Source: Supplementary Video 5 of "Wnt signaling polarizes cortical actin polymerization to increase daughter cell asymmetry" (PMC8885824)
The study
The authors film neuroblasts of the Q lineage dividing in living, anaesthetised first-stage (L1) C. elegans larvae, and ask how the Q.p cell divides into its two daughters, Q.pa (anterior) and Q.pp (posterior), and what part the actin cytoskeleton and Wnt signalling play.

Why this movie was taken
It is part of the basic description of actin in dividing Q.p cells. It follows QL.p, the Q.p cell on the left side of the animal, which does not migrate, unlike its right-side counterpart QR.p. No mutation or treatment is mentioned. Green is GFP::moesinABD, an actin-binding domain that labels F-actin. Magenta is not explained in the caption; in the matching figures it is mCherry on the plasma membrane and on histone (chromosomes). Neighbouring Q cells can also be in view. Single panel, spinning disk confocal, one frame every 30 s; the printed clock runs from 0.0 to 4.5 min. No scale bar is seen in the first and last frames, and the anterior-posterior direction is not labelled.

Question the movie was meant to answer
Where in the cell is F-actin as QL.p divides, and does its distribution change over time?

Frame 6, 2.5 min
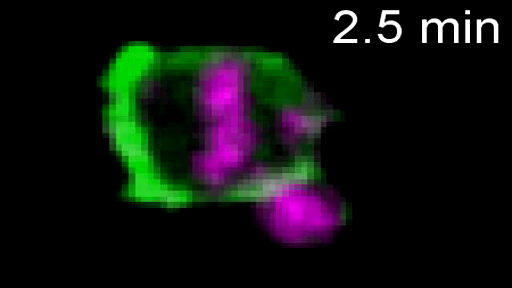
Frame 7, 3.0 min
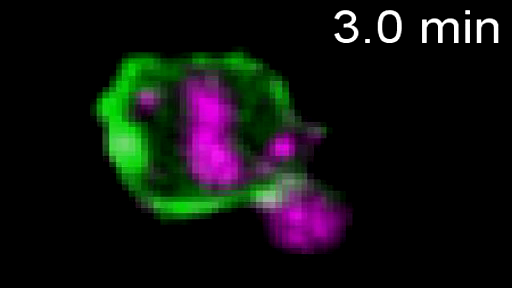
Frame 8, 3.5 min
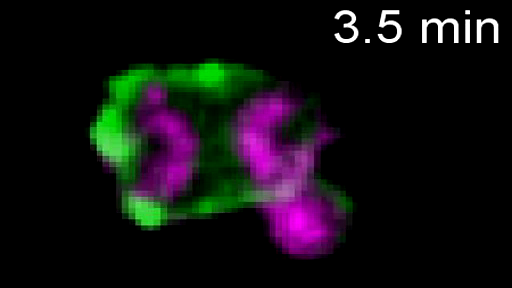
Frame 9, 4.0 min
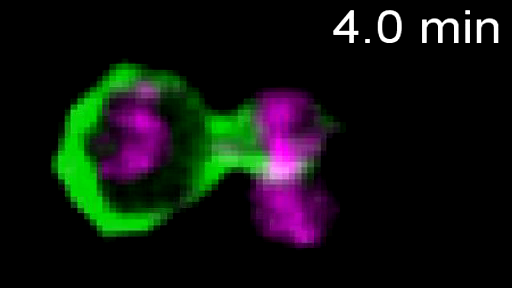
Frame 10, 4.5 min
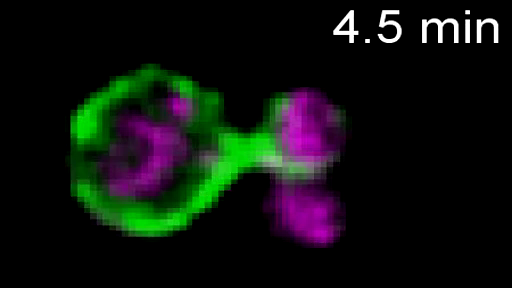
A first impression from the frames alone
Most of the size inequality appears within one 30 s interval, after anaphase has separated the chromosomes. In the frames, the halves on either side of the midzone are fairly similar at 3.5 min, but at 4.0 min the small daughter has about a third of its sister's area and the actin-rich pole bulges outward. Inference: volume is moved during furrowing, either by cytoplasm squeezed from the small side or by active expansion of the actin-rich pole. Early spindle displacement alone would not predict this timing.

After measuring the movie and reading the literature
Unequal daughters form during furrowing; clock likely misprinted
In this one dividing worm nerve-precursor cell the two halves do become much more unequal after the chromosomes separate, as the paper already reports and plots, but the change is spread over two frame gaps rather than one, and frames were probably 90 seconds apart rather than the 30 seconds printed on the movie.

First, what could not be tested: one movie of one cell, in 2D, without a cytoplasmic tracer, cannot show that cytoplasm flows or what drives it, and the match of movie to figure below is by eye.

When QL.p divides, its front half becomes a large daughter that lives and its rear half a small one that dies. The first reader saw the inequality appear suddenly, between clock 3.5 and 4.0 min, and inferred that volume moves during furrowing.

The inequality does arise late. With the neighbour masked and the cell cut at plate, midzone or furrow, the large-to-small area ratio is 1.19 at metaphase (frame 7), 1.90 in anaphase (frame 8), 2.84 with a neck (frame 9) and 3.05 at the end. Between frames 8 and 9 the small side loses about 24% and the large side gains about 14%, with total area nearly unchanged. But the halves were not similar at frame 8, and 53% of the shift came before the named interval, 40% within it. 'Most in one interval' is not supported there.

The 30 s is doubtful too. Supplementary Fig. S1b shows this very cell, recognisable by its spikes, paired magenta dots and neighbour. Three of its four panels, labelled -9, 0 and 3 min, match frames 1, 7 and 9; both spacings give 90 s per frame. The QR.p sister movie also runs on a 90 s clock. I infer that the Video 5 clock runs three times too slow against the true elapsed time.

Other movies help only in part. Of three wild-type movies, one could be timed: Video 3 rises at every step from 1.43 to 3.57, yet 44% of its shift falls in the first interval, so the rate is uneven. Video 4 was not monotonic and Video 2 could not be segmented. The wve-1 knockout ends near 1.1.

The paper already reports the biology: a continuous increase from 1.2 to 2.7 not easily explained by spindle and ring position, plotted for ten QL.p cells, lost in wve-1 although the plate stays off-centre, and near-equal in Wnt-pathway disruptions. Its Discussion proposes that posterior cytoplasm moves through the furrow as the anterior pole expands. Related size control is published in fly precursors and fly neuroblasts.

So the finding is real in outline, overstated in timing, and already published. What is left is a probable clock error, which matters to anyone taking rates from this movie.

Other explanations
1) A genuine abrupt switch within 30 s after anaphase separation: 0.04. Against: frame 8 is already 1.90 and the figure times make the gap 90 s. For a fast phase in general: Video 3's first interval holds 44% of its shift, but that is earlier in division. 2) Mostly tilt or focus change: 0.08. For: 2D images only, cortical detail changes between frames, frames 6 and 7 differ by 0.23. Against: total area flat, and the paper's averages show the same rise. 3) Spindle displacement alone: 0.03. Against: ratio near 1.2 at metaphase and about 3 at the end here; in the paper wve-1 keeps the pole-to-chromosome offset (Fig. S3c) yet ends near 1.2 (Fig. 2d). 4) Squeezing of the small side by myosin rather than pushing by anterior actin: not separated by this movie. The paper reports homogeneous NMY-2 at the furrow; PMC11125515 reports nmy-2 mutants with Q.p size defects, so a myosin share stays open. 5) For the clock, the figure labels rather than the movie's are wrong: about 0.1. Methods and the Video 5 caption say 30 s, but sister Video 4 has a 90 s clock and caption, so intervals in the paper do vary.

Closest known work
Nearest: PMC8885824 (source, opened): same cell, same size change, same mechanism proposed; describes a continuous rise. Left as new: only the probable 90 s interval, a labelling matter. PMC9928585 (opened in passages): Drosophila sensory organ precursor; volume constant, unequal pole growth in cytokinesis, branched actin at the larger pole, spindle asymmetry insufficient, late-anaphase optogenetics still changes size; different organism. PMC5680339 (opened in passages): Drosophila neuroblast, unequal cortical expansion after anaphase onset tied to myosin flows rather than actin. PMC11125515 (opened in passages): Q.p size asymmetry with NMY-2, TOE-2, PIG-1; no size time course in the passages read. PMC9536578 (search listing only): ECT-2 and contractility in unequal neuroblast divisions. PMC3032534 (not available).

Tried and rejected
Single-interval jump at frames 8-9: rejected by the area series. First automatic furrow finder for Video 3 misplaced the cut in frames 4-5 (ratios of 13-14); redone with checked cuts. Video 4 series not monotonic, so unusable for timing. wve-1 series also fluctuates (1.55, 1.59, 1.75, 1.41, 1.70, 1.09, 1.09; spikes included), so only its end state is used. Video 2: masks leak into neighbours at all thresholds (ratios 0.26-2.95), discarded as a failed measurement, not as a negative. Frame 10 as the Fig. S1b '6 min' panel: shape differs. Registration of Fig. S1b to the movie could not be run, as figures are not available to the sandbox. Video 6 could not be opened (limit).

